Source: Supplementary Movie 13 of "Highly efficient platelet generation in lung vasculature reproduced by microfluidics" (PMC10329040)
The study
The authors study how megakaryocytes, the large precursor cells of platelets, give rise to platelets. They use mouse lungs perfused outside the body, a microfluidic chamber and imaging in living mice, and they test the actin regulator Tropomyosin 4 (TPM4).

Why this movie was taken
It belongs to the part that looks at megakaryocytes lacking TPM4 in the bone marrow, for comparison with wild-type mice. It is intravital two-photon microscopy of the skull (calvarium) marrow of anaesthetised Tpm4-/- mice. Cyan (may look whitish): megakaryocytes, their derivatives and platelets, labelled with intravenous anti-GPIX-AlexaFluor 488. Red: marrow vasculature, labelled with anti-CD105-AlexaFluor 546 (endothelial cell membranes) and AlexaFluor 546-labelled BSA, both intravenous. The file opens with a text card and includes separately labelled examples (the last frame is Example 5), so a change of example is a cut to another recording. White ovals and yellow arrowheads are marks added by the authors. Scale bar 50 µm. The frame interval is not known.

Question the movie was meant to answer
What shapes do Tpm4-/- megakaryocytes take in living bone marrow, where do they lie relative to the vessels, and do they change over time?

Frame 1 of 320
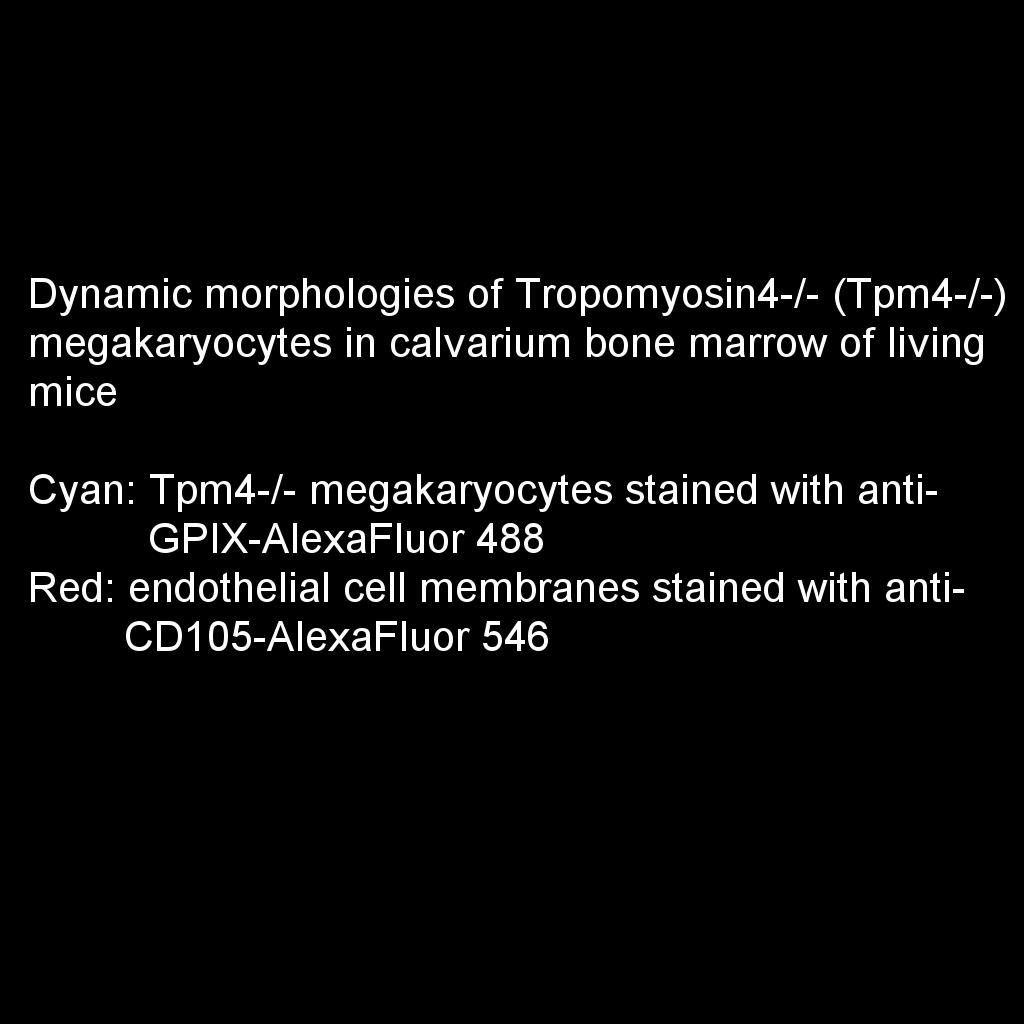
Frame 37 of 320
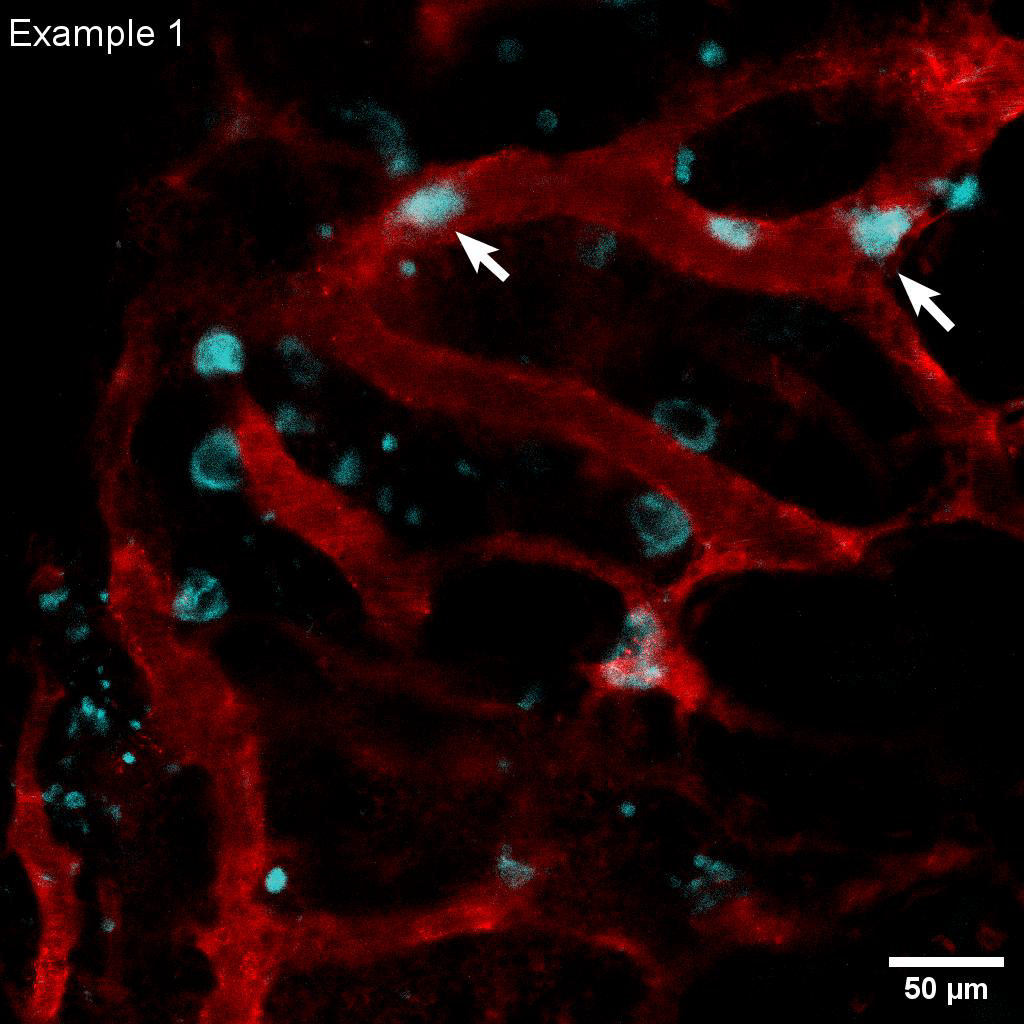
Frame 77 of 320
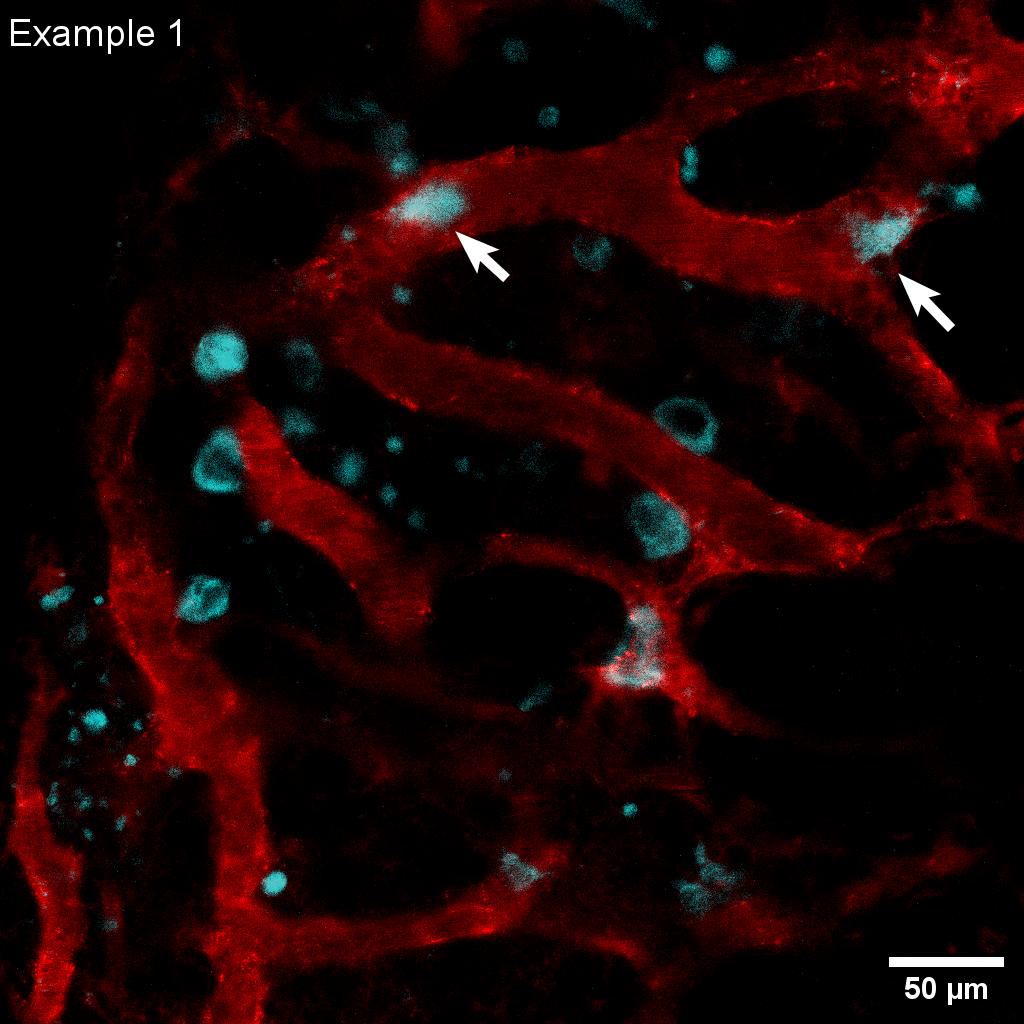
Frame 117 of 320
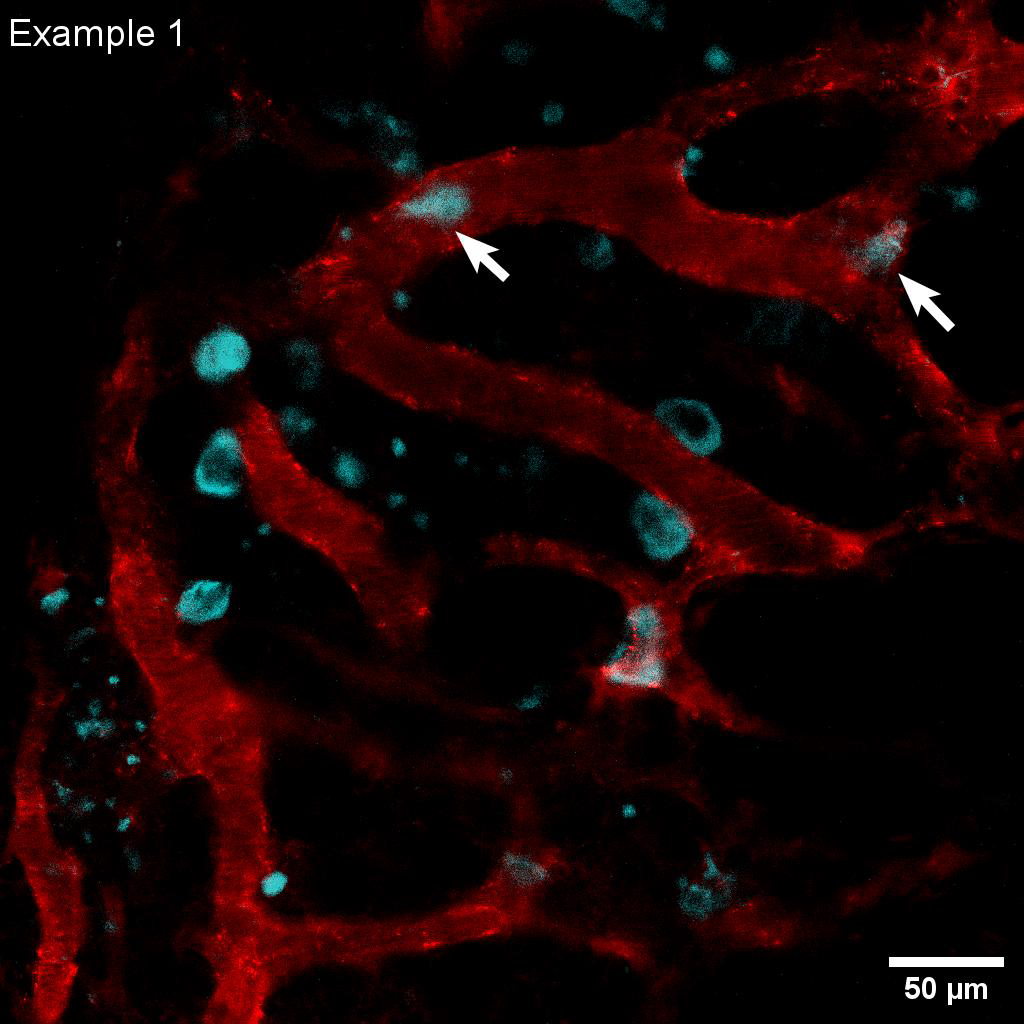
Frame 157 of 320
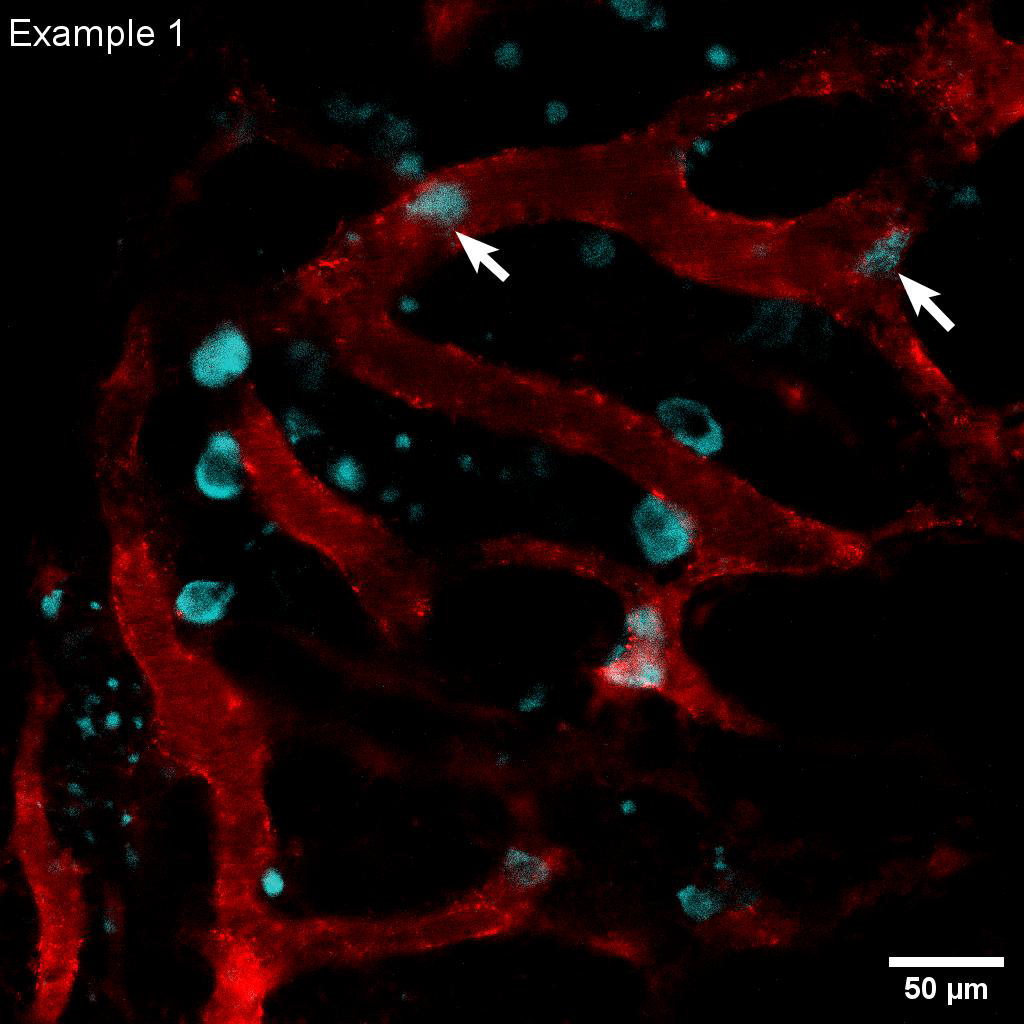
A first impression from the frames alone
A large GPIX-positive body rounds up, slides along the wall and is lost in one step. The frames show an elongated body about 23 µm long that moves nearly 20 µm along the wall while becoming compact, and is then gone, while the marked cells on either side stay. No tether or trail is visible. Inference: whole-cell or large-fragment release by failure of adhesion, rather than progressive shedding. Passage of megakaryocytes or large fragments to the lung is established, but catching the slide before loss would show how hold on the endothelium fails. Part of the shrinkage could be exit from the plane.

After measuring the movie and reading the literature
A platelet-precursor body slips along wall, then vanishes
In one recording of living skull marrow from a mouse lacking Tropomyosin 4, one roughly 23 µm platelet-precursor body resting at a vessel wall suddenly shortened, slid almost 20 µm along the wall over three images, probably downstream, and was gone in the next image.

What cannot be tested comes first. This is one event in one recording of one genotype. The files hold no depth, nuclear or downstream information, so the cause of the loss, and whether the body is a cell or a fragment, stay open.

What is seen is solid. In Example 1 a GPIX-bright body, about 23 by 12 µm, sits over the red lumen at the upper wall of a sinusoid and hardly moves from frame 37 to 43. A faint tail shows on its right end in several frames, so the first reader's 'no tether or trail' is too strong. At frame 44 it has shortened to about 16 µm and jumped 12 µm left. It slides about 3 µm per frame for two more frames, and at frame 47 it is gone. Signal at its last site falls from 146 to 1.4 while neighbours remain, and there is no cut.

Was this downstream? Probably. Small cyan pieces in frames 157 and 158, taken to be one piece, step left along the same route, and material near the marked right-hand cell lies on its left. Red texture in the lumen tilted the other way, but the walls slope likewise and that measure is not reliable.

The best reading is that a large megakaryocyte-derived body lost its hold and was swept off whole (about 0.75). Against it: signal fell by 11% before the slip and 28% before the loss, and a slow wobble also shrank a neighbour before the slip, so leaving the focal plane is not excluded. During the slide, though, the neighbour did not shrink while the body did. Small area and a filled centre favour a fragment, but other large objects are also filled, and a platelet clump remains possible. Adhesion failure and a broken tether cannot be told apart.

The same scan found no second event in Examples 3-5; Example 2 was not scanned. In the wild-type movie its only hits were just before a cut.

The paper prints the body at time zero and its absence at 9:48 in Fig. 8a without comment. The nearest paper opened filmed whole megakaryocytes adhering inside sinusoids and very large fragments being released in RhoA-/- mice. Loss of anchorage is known in integrin knockouts, and another study calls detachment unclear. What is left as new is the order of steps, seen once: a new case of a known kind.

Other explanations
1. Exit from the optical plane while still attached (about 0.15). For: no z information; 11% signal loss before the slip and 28% before disappearance; slow wobble that also shrinks the doublet. Against: mean brightness held, loss complete in one frame, neighbours still there, and no return detected through frame 69 or in the sampled later frames.
2. Breaking of an upstream tether or neck, i.e. release of a proplatelet-like fragment (a cause within detachment, about 0.4 of it). For: faint tail on the right end in frames 38 and 40-42, not clear after the slip, and abrupt shortening. Against: no parent cell joined in plane.
3. GPIX-positive platelet clump or embolus rather than megakaryocyte material (about 0.15). For: anti-GPIX labels platelets; no nucleus resolved. Against: brightness like the marked fragments; no growth seen. Not excluded.
4. Crawling or drift against flow (under 0.1). The only support is the confounded streak tilt of; the moving piece in a check is against it.
5. Drift, splice or display artefact (under 0.02): checks.

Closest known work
PMC5481742 (opened): nearest. Skull two-photon imaging in RhoA-/- mice: entire megakaryocytes transmigrate, adhere inside the lumen for up to 30 min, or extend and release very large proplatelet-like fragments into the circulation. Same: large intraluminal bodies that adhere, and release of large pieces. Left as new: only the order of steps (hold, shortening with slip, slide, loss), once, in Tpm4-/-; its movies were not viewed, so they may already show it.
PMC12507435 (opened): integrin beta1/beta3 double knockout, whole megakaryocytes leave the marrow, filmed with anti-GPIX; mutant cells detach in a flow chamber. Differs: anchorage to marrow matrix.
PMC6211653 (opened): megakaryocytes enter sinusoids as large protrusions; detachment mechanism called currently unclear.
Junt et al. 2007 Science (not opened; known through): large fragments shed into sinusoids.

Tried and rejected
Red-lumen streak tilt and frame-to-frame correlation for flow direction: the tilt nominally opposed leftward flow but is confounded by wall slope; lagged correlation peaked at zero shift (static texture). Red minus median for a trail: dominated by wobble. Local drift in a check was pinned by the authors' static arrow, redone with centroids in a check, where the marked right-hand cell is clipped by its box and so not used for area. First appearance scan gave no output; rerun in a check for frames 43-69 only. Tpm4 dependence: one event, cannot be tested.

